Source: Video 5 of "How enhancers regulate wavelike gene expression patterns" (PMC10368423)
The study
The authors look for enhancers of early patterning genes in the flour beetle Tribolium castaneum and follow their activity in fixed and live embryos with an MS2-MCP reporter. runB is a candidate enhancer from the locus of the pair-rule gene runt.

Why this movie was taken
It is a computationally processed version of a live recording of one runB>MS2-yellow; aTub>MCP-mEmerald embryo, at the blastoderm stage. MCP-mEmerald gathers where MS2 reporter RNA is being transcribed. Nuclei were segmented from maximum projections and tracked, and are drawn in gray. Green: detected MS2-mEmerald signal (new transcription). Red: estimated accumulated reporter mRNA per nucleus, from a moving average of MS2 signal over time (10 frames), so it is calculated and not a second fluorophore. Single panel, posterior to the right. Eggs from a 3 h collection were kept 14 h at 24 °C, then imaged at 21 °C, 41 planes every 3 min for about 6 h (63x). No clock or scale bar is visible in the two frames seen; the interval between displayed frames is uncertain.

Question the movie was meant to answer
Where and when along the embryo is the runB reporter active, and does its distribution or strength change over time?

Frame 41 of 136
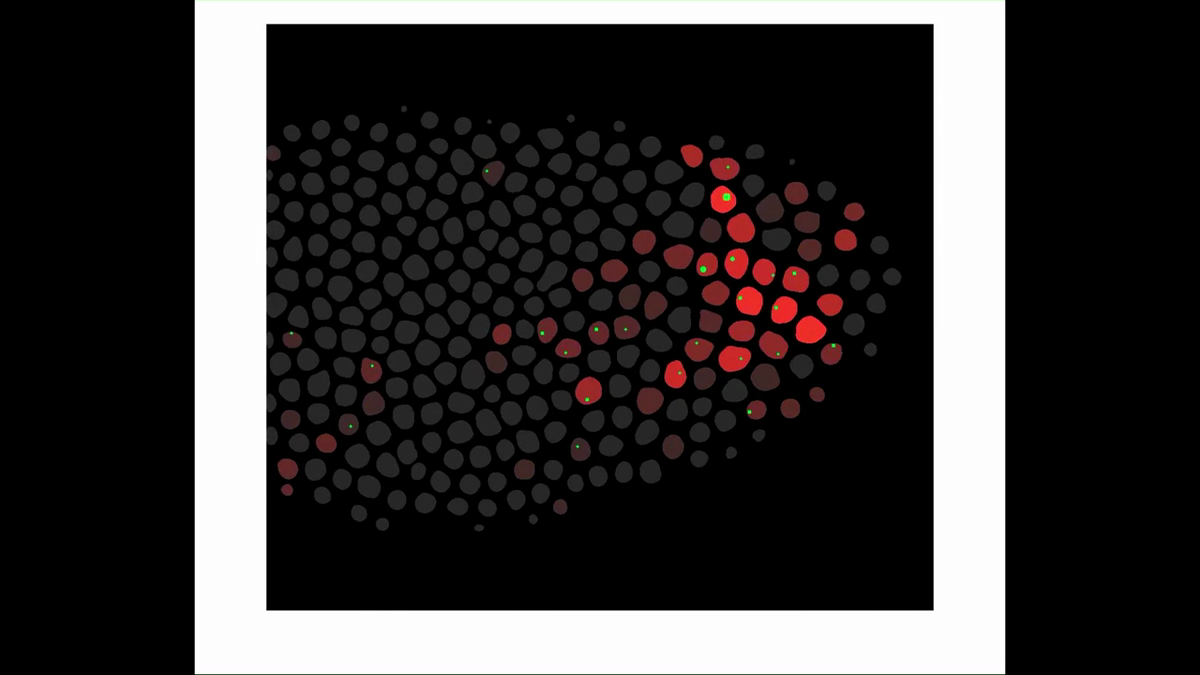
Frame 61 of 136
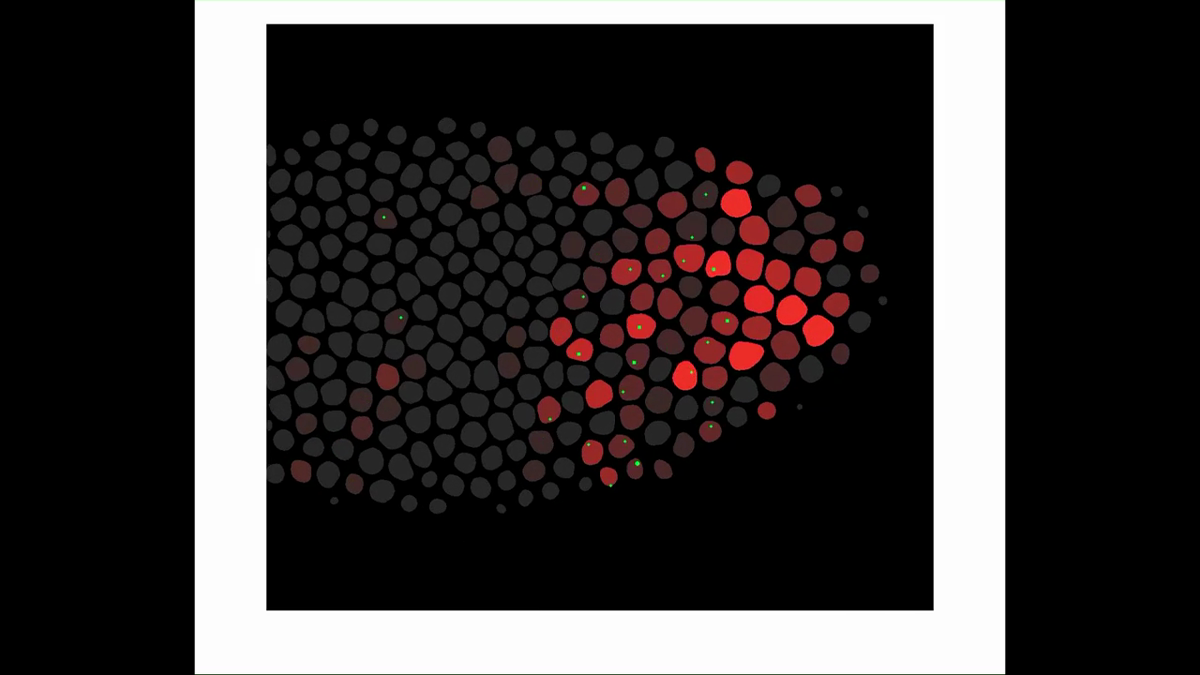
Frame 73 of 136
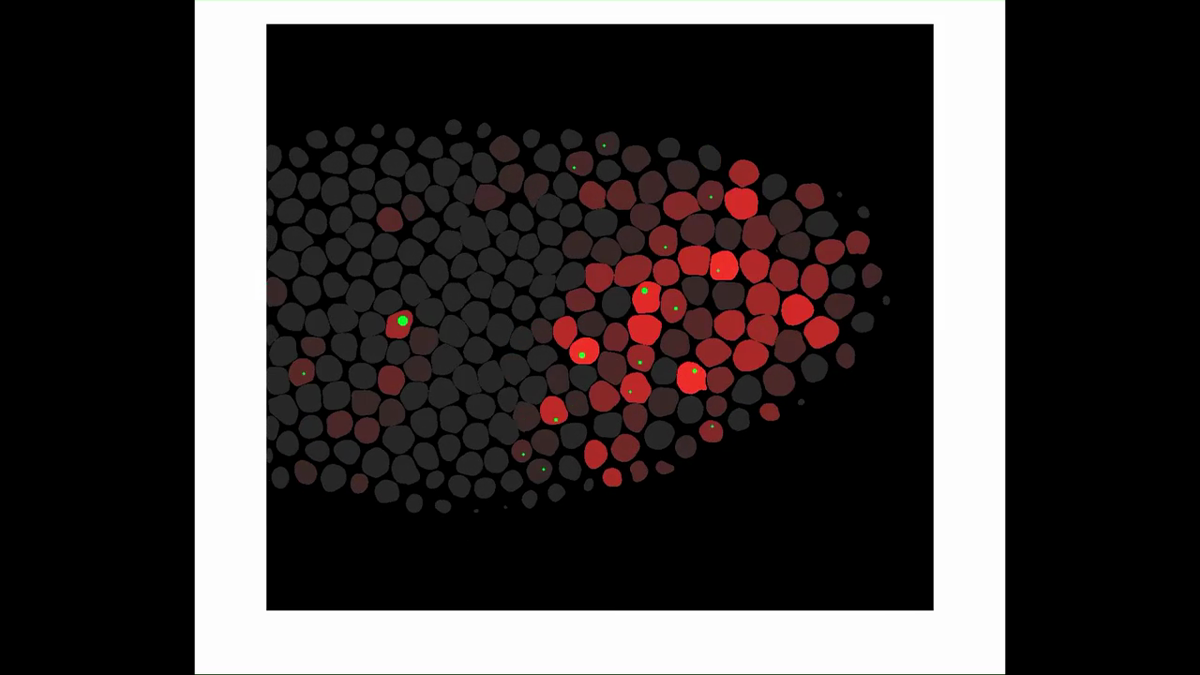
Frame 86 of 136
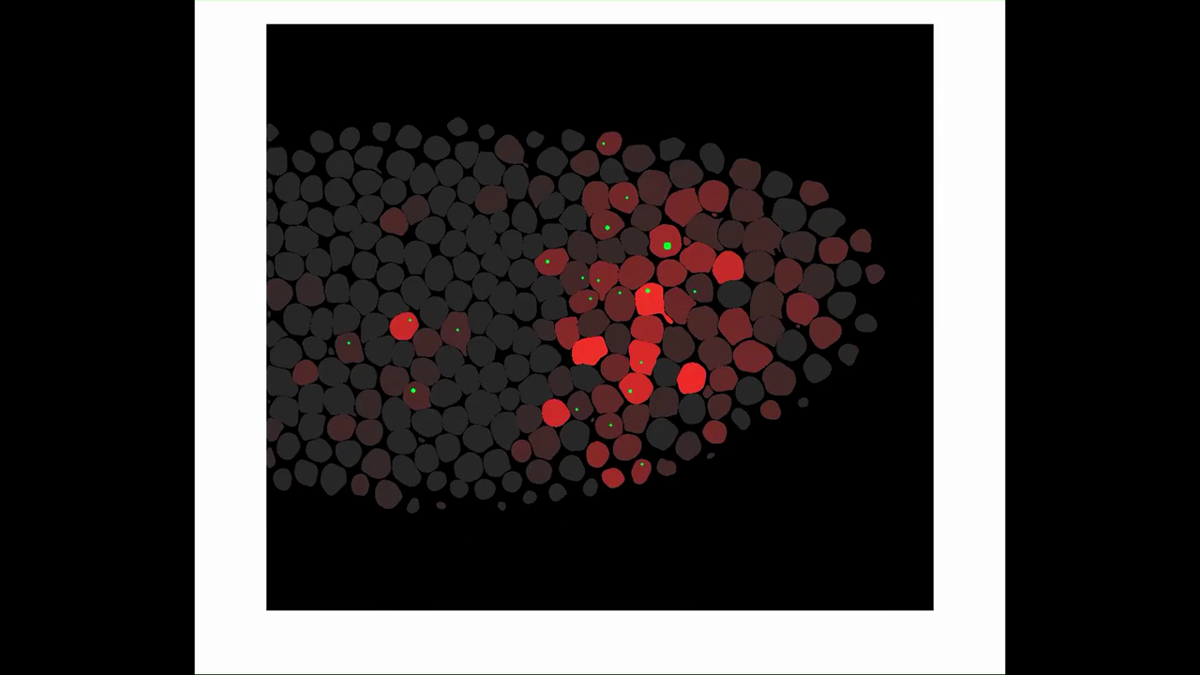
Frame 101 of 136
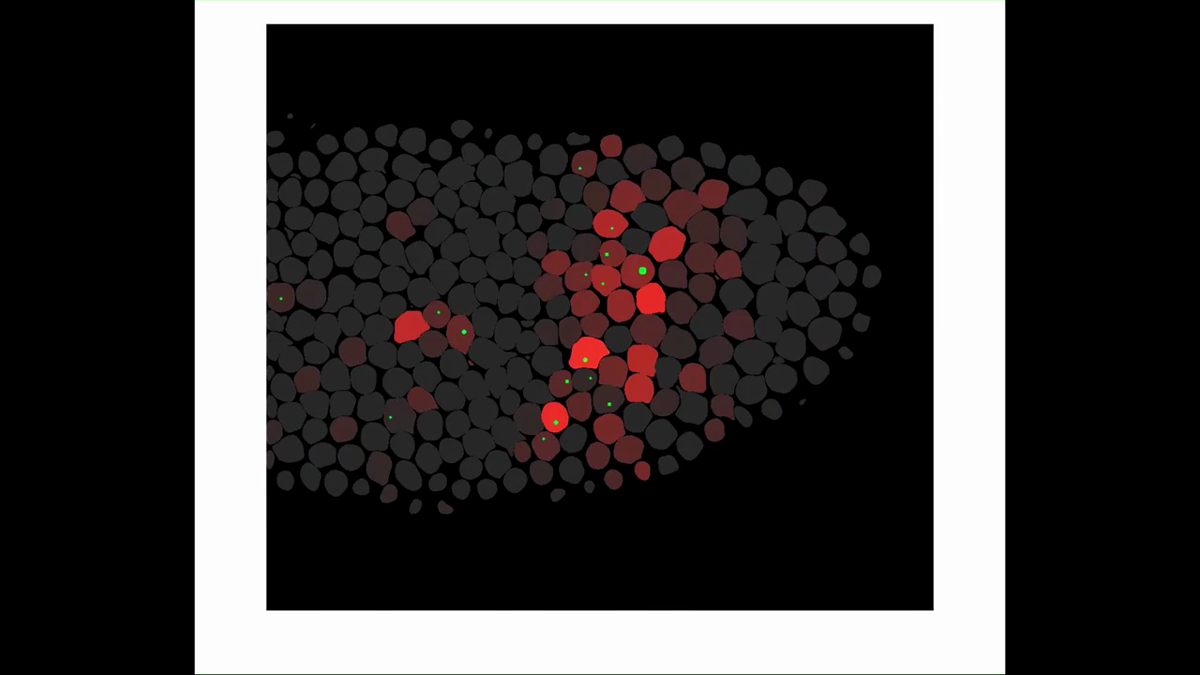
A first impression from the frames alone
The wave decelerates into a stripe because its rear keeps moving while its front nearly stops. Seen: by frame 61 the posterior quarter has stopped firing while nuclei anterior to it fire. After about frame 73 the rear limit of firing keeps retreating anteriorly while the front gains less than one row, so a broad domain becomes a stripe a few nuclei wide. My earlier measurement put the median firing position about four rows forward between frames 41 and 57, then only about three more by frame 133. Nuclei keep their neighbours and drift the other way. Inference: on-switching and off-switching may have different spatial controls, such as a moving repressor and a stationary activator limit. Deceleration into stripes also fits graded timing in the pair-rule circuit known from other work.

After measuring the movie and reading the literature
Beetle stripe sharpens mainly from its rear edge
In one beetle embryo a broad zone of reporter activity narrows to a stripe because its rear edge keeps moving forward after its front edge has almost stopped, as the authors' own plot shows and as their graded-speed wave model already predicts.

A pair-rule stripe in the beetle blastoderm starts as a broad cap of transcribing nuclei at the rear of the egg. Does it become a stripe because its rear edge keeps advancing while its front stalls? In this one embryo, yes; why is untested. The perturbations that would decide the cause cannot be run here, and comparing on and off times nucleus by nucleus showed no speed difference in the anterior half.

The movie holds 34 real time points. I followed green transcription spots, not the time-averaged red, in a common nuclear frame. All 108 spots in the rear zone occur in the first 15 steps and none in the other 19. The front lay at 588 px in frames 41-53, 548 px in frames 73-86 and 538 px at the end; the rear at 809, 684 and 613 px. With nuclei 27 px apart, after frame 73 the front gains about half a spacing and the rear about two and a half. The speed difference over that period is 4.6 px per step (95% interval 2.2 to 6.6), though the last windows alone do not separate the edges.

Artefacts do not explain it. Nuclei drift the opposite way. The recording dims to similar levels in silent posterior nuclei and in anterior ones that still show spots, and displayed spots match raw spots in 99% of cases against 8% for shifted positions.

The interpretation is only partly supported. Both edges slow, the front still creeps, and before frame 53 the front was the faster edge. Firing lasts about 7 steps at 738-790 px and at least 18 near the final stripe. One slowing wave would give a nearly stationary front and a late, still-moving rear, and the authors' simulation with a single speed gradient does this: front 34 to 18% of the axis, rear 100 to 22%. A fixed activator limit with a moving repressor remains possible but is not needed.

The finding is not new. The Figure 6D kymograph shows a near-vertical front and a sweeping rear, and Video 6 the same profile, with a weaker asymmetry in the smoothed signal; the text I read mentions only a strengthening wave that forms a stable band. Earlier work states that Tribolium eve waves shrink as they move anteriorly and that stripes in a static frequency gradient shrink at a falling rate. What is left is spot-based edge timing for one enhancer in one embryo. The single hbA embryo did not narrow, but it is a different gene and wave phase.

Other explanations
(1) Separate spatial controls, a stationary activator limit in front and a moving repressor behind (first reader): about 15%; untested. For: only 11 spots in the 78 px ahead of the front in steps 18-33 against 245 behind it. Against: on-times and off-times are both graded, both edges slow, the front still creeps, and the model does without it. The movie cannot separate it from the kinematic wave.
(2) Detection loss from dimming: about 3%. Raw nuclear signal falls from about 40 to 24-31, similarly anterior (26), in the stripe (31) and posterior (24), and anterior nuclei nearly as dim still show spots. Video 5 spots coincide with raw spots in 99% of cases versus 8% for shifted controls. Unselected raw spots show the rear moving 811 to 705 px and the front 569 to 546 px in lab coordinates; this is weak support, because noise spots give a raw front of 557-559 px even before the domain forms. Posterior nuclei are the dimmest at the end, so a small loss at the curved tip is not fully excluded.
(3) Lag of the 10-frame moving average: affects red and Video 6 only; green shows the effect without it. In Video 6 the half-maximum front goes 37 to 31% and the rear 61 to 51% after about step 18, a ratio under 2:1, weaker than green.
(4) Nuclear flow: mapped out; nuclei drift the other way.
(5) Late segmentation faults (merged nuclei at frame 133): could disturb the last mapping steps; most of the narrowing is earlier.

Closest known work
PMC4199486 (El-Sherif et al. 2014; opened, keyword passages): endogenous Tc-eve 'is expressed in waves that shrink while propagating from posterior to anterior', with anterior-border position and stripe width plotted over time in wild type and RNAi embryos (its Fig 4, legend read, figure not seen). It also says that with a static frequency gradient stripes keep shrinking, at a decreasing rate. Same: species, stage, pair-rule wave, narrowing, graded-timing explanation. Differs: another gene, fixed-embryo mRNA, no live per-nucleus timing.
PMC10368423 (source, opened): same embryo as a kymograph.
PMC6329609 (abstract only): speed regulation for gap genes. PMC5633203, PMC10948998 (abstracts only): Drosophila pair-rule shifts and eve MS2.
Left as new: only the edge speeds and firing durations measured from spots in one embryo.

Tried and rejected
Judging edges from red was rejected because it is a 10-frame average. The first match of raw to Video 5 spots used an assumed crop and failed (about 22% within 6 px); with scale and offset fitted to the nuclei the match was 99%. One script returned nothing and was rerun. The straight-line fit of per-nucleus on and off times gave equal slopes at x<680 and overlapping ones at x>=680: it does not support different speeds within either half. Late windows alone do not separate the speeds. The hbA embryo is a weak negative control: different gene and wave phase.

